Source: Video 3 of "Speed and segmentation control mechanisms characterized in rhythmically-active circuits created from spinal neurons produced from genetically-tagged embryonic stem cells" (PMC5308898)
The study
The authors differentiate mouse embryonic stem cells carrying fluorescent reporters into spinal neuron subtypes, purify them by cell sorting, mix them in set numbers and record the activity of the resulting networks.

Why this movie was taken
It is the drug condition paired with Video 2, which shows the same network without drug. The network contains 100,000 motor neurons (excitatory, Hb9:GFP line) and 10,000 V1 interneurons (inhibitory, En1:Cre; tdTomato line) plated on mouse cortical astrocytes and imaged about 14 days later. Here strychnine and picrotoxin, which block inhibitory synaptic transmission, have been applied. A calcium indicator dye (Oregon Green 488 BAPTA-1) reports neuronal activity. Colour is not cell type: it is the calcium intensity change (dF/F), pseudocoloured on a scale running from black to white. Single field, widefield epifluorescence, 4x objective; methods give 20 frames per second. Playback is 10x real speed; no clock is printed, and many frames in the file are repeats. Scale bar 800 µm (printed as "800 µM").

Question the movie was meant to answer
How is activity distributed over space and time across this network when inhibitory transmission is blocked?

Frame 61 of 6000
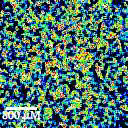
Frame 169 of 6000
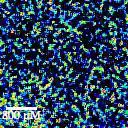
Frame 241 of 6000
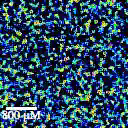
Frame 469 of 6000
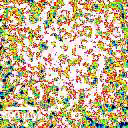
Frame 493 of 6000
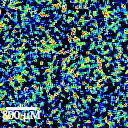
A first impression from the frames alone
Burst readiness appears high soon after a burst, nearly absent at intermediate delays, then high again. The fifteen intervals in the notes are 50 to 150 frames (eight), 280 (one) and 580 to 870 (six), with nothing between 280 and 580. Simple recovery from refractoriness plus chance triggering predicts that ignition becomes steadily more likely with time. Here the network re-ignited while residual calcium was still raised (ninth, fourteenth and sixteenth bursts), yet stayed silent for hundreds of frames at lower calcium. Inference: besides a brake, there may be a short window of raised excitability after a burst, for example residual-calcium facilitation, asynchronous release, extracellular potassium, astrocyte glutamate or persistent inward current in motor neurons. Simple release from residual calcium alone cannot be what permits firing. Established elsewhere: disinhibited cultures also group bursts, so the clustering is not new. The non-monotonic timing in this spinal motor neuron network is the point worth testing.

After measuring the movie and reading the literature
Disinhibited motor neuron bursts: pairs, then silence
With inhibition blocked, one sheet of motor neurons fired whole-field bursts mostly in quick pairs (one triplet) followed by long silences, a pattern best fitted by a slow brake that switches firing off after about two bursts and releases it only after a long recovery, with no need for a burst to make the next one easier.

With inhibition blocked, this motor neuron-V1 network fires all-or-none bursts over the whole field. The reader's timing is right: 16 bursts, with 8 of 15 intervals at 50-150 frames, one at 280 and 6 at 580-870. No whole-field burst came in 1890 frames at risk between delays of 300 and 580. Chance triggering after a refractory period would rarely do this (p about 0.01 without choosing the window by eye). Three bursts do start on raised calcium. Two partial events occurred during long silences, one inside the gap; counting them weakens the pattern (lag-1 -0.62, p 0.009) without removing it.

The reader's explanation fares less well. The order of the intervals matters: a quick repeat follows 6 of 7 long gaps but only 1 of 7 short ones. The network therefore does not become ready after every burst; it fires about twice and then stops. A brake alone does not reproduce this, and adding a brief boost after each burst helps (p 0.007). But a brake with separate off and on thresholds, and no boost, fits far better: 0 of 150 simulations of the brake-plus-boost model give so large an advantage, whereas 49% of simulations of the latch do. All 15 follow-on bursts then fall in one open state at one constant rate. Pooling open and closed states by itself makes readiness look high, absent, then high again. This is a fit to 15 intervals from one recording; only an additive boost was tested, and the cause of any brake is untested.

The same network without drug lacks the pattern at the main threshold (20 of 34 intervals at 150-280 frames). Other drug recordings are mixed. Fig 6D looks clustered. Fig 5C, same ratio and drugs, fills the middle range with 32 intervals, alternates only weakly (p 0.06), needs no boost, and leans to a latch (p 0.053). Fig 6B, same network, shows three lengthening intervals. The claim is therefore limited to this movie.

The paper plots grouped bursts and draws pairs in its Fig 8 cartoon, but the passages read analyse only synchrony and irregularity. Bimodal timing in disinhibited cultures, and the reader's facilitation argument, are in PMC3795681. What is left is a small spinal example. Test stimuli at set delays after first and second bursts, separately, would decide: a boost predicts a lower threshold after the first burst than after long rest; a latch predicts no difference.

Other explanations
1. Slow brake plus short post-burst boost (the reader's idea). Better than a brake alone: LR 9.1, bootstrap p 0.007; LR 5.7-9.4 for refractory periods of 20-50 frames and 4.7-11.2 when any one burst is dropped. But clearly worse than the latch (0 of 150). About 15%.
2. Smooth recovery plus chance: brake-only simulations reach the alternation with p 0.0005 and the gap with p 0.001. About 5% here; yet it suffices for Fig 5C against a boost (LR 0.25, p 0.89).
3. Wave re-entry from outside the 3.3 mm field: fronts enter from the lower or left side at 1261, 2591 and 5401, but repeat delays vary from 50 to 150 frames. Coarse sampling; not excluded, about 8%.
4. Several local initiators taking turns: early signs at the bottom (3761) and top (4621); untestable here, about 5%.
5. Splice, freeze or saturation artefact: none seen in sampled frames, and Video 2 with the same export lacks the pattern. About 2%.

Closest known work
PMC3795681 (opened), nearest: bicuculline-treated cortical cultures; network events in series with bimodal intervals (about 1 s, and tens of seconds). It states that an event is more likely if another occurred recently even after activity returns to baseline, and models facilitation, fast depression and slow adaptation; border reverberation is named as an alternative. Same: disinhibited excitatory network, bimodal timing, the reader's argument. Differs: cortex, electrodes, series rather than mostly pairs, faster short mode (2.5-7.5 s here if 20 fps). Left as new: one spinal motor neuron example, its short-long order, and that a latch fits it better than an additive boost.
PMC5665536 (opened): facilitation and astrocytic recycling; sub-bursts of tens of ms and about 10 s intervals.
PMC7198714 (opened): spinal slice cultures and persistent sodium current; cites earlier disinhibited spinal culture papers that I could not open; bimodality not seen in passages read.
PMC5802926, PMC8855656 (abstracts only): superbursts; episodic spinal rhythms from h- and pump currents.

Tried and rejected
My first reading, a post-burst boost plus brake, was given up after the hysteresis test. Frozen or spliced frames: none sampled. Matching Fig 6A/6B to the movies to fix the time base: unconvincing (best r 0.68 at the edge of the range, and 0.62), so seconds rest on the Methods rate. First versus second burst size: saturation and 10-frame sampling make it unreliable. Fig 5C and 6D times were read by eye from small figures and may miss doublets.

